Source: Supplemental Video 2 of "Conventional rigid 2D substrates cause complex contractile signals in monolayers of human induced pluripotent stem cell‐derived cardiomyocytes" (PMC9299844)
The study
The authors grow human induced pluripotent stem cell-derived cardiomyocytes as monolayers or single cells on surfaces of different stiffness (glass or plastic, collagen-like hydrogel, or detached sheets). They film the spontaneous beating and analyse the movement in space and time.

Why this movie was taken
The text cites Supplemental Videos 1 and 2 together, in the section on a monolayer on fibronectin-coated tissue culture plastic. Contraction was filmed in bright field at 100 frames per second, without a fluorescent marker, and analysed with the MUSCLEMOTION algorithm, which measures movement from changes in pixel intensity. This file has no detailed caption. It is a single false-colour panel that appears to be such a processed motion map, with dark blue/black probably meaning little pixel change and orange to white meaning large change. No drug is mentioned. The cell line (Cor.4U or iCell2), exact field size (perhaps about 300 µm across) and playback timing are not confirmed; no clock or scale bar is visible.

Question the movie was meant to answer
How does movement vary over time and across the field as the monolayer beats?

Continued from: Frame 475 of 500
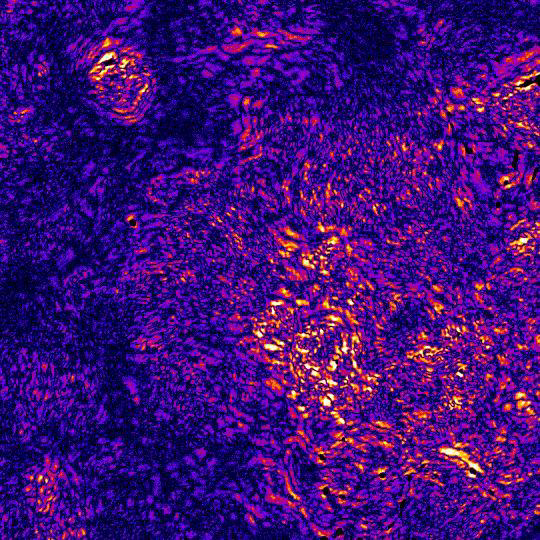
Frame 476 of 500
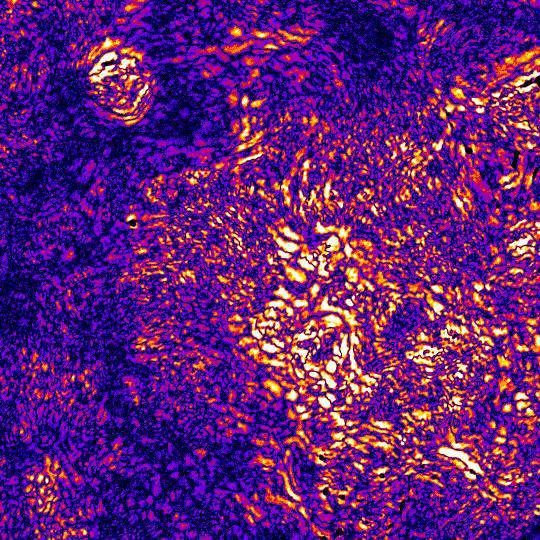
The monolayer is shortening quickly in the upstroke of its fifth beat, as calcium already released in excited cells probably keeps recruiting cross-bridges. Within one frame, about 10 ms at matched playback, the central and lower-central cells go from bright grains to broad, partly saturated patches at the same sites, while the elongated cells above and left of them rise from weak to moderate movement. The whole right half gains together without a travelling front, so differences in shortening or restraint still explain the pattern better than slow conduction, although a delay shorter than one frame is hard to judge.

The rounded group strengthens too, while the cells just beside it, toward the centre, move far less. Such a sharp boundary suggests that the group shortens itself and is poorly coupled mechanically to those neighbours, or that they are firmly anchored or low in texture.

The small upper-left resting cluster keeps the same signal as movement rises around it, so its cells have still shifted little.

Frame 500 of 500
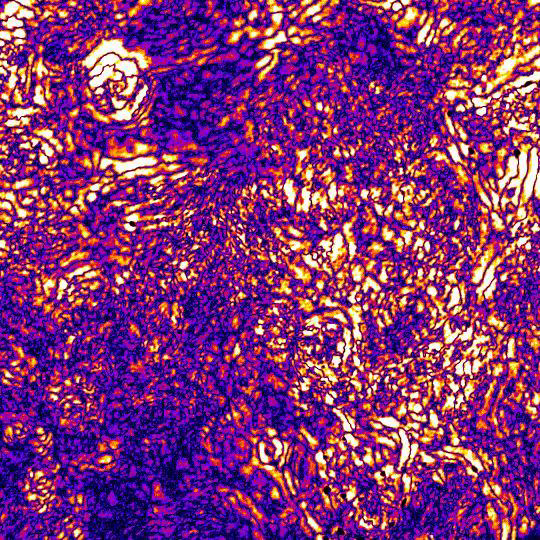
The monolayer carries its fifth beat through peak shortening into mechanical redistribution, and recording stops before it relaxes. Calcium-activated cross-bridges probably remain attached, while the balance of pull between neighbours changes. Central cells peak near frame 480, then weaken to a low near 492 as the upper-left cells and the strands below the rounded group strengthen. Lower cells, including a ring-shaped one, join by 492, and central movement is returning by 496. This fits early-shortening cells being stretched by neighbours and then drawn to a new position, though stiffness and calcium are unmeasured.

The rounded group stays saturated with nearly the same fine pattern from 484 to 500, about 160 ms at matched playback. Holding a shortened position explains this better than constant speed, favouring a displacement map. The cells beside it toward the centre and the pocket right of centre stay comparatively quiet, suggesting firm anchorage, weak contraction or poor texture.

Five regular onsets with the same regional order support one coordinated excitation shaped by uneven mechanics, although a fixed activation route remains possible.

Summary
Human iPSC-derived cardiomyocytes on rigid plastic beat as one coupled sheet, and the map shows the movement this produces. Pacemaking cells probably reach threshold and excite their neighbours through gap junctions. Calcium then lets myosin shorten the cells, and calcium clearance lets them relax. Neither voltage nor calcium is recorded.

Five beats begin near frames 3, 120, 239, 356 and 474. If playback matches the 100 frames per second recording, these fall near 0.03, 1.2, 2.4, 3.6 and 4.7 s, or about 51 beats per minute. In each beat, a curved lower-right strand, other lower-margin cells and a lower-left group move first; movement reaches almost the whole field within about 20 ms and is then strongest in central and lower-right cells. Upper-left cells join about 0.1 s after onset. Upper-central movement halves near 0.2 s as lower cells peak, then returns as right-hand cells strengthen. In the four complete beats, most movement collapses by about 0.5 s, and the slowest region, the rounded upper-left group, settles by about 0.9 s. The fifth is cut off before relaxation.

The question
The movie answers this partly. Movement is regular in time: onsets are about 117–119 frames apart, with diastolic quiet between (frames 119, 238, 473). Across the field it is uneven but highly repeatable: at the same phase, even the fine pattern is almost the same from beat to beat. Frames 240 and 359 show central and lower-right cells leading in different beats while the left lags; by frame 500, later in a beat, upper-left cells move strongly. The sheet therefore starts almost together but moves in a regional sequence, as expected if neighbours pull on one another. Elsewhere, such sheets also begin contracting at several sites although excitation crosses them in one direction (PMC7511828).

The signal behaves like displacement from a reference, since the sheet never pauses between contraction and relaxation. Cause remains open. The map cannot separate shortening from being pulled, saturates in strong movers, and depends on optical texture. Lower-margin cells lead and the left margin lags the rest by less than one frame, in the same order every beat; camera readout, a fixed activation route or unequal excitation-contraction delays could all produce this.

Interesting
1. Upper-central movement halves mid-beat and returns with an almost entirely different pattern (frames 362–391, and the same in the earlier beats). These cells may shorten early, then be pulled to a new position by neighbours. The dip and the change of pattern are secure, the pulling moderately likely. Signed displacement tracking with calcium imaging, or local myosin inhibition, would test it.

2. The rounded upper-left group rises quickly, holds its shortened pattern late in the fifth beat, and relaxes last, beside quieter cells. It may be a thicker or poorly coupled cluster. The behaviour is secure, the cause uncertain. Staining connexin-43, N-cadherin and sarcomeres, with voltage and calcium imaging, would test coupling and clearance.

3. Small clusters keep signal in diastole, and the sheet's resting signal falls with each diastole, most in the upper-right cluster, while a lower-right margin cluster appears late. Slow drift toward the reference image probably explains the general fall; local shifts, loosely attached cells or non-beating cells could explain the exceptions. Confidence in any one is low. Repeating the analysis with other reference frames, inspecting raw bright field, and staining for troponin and viability would help.

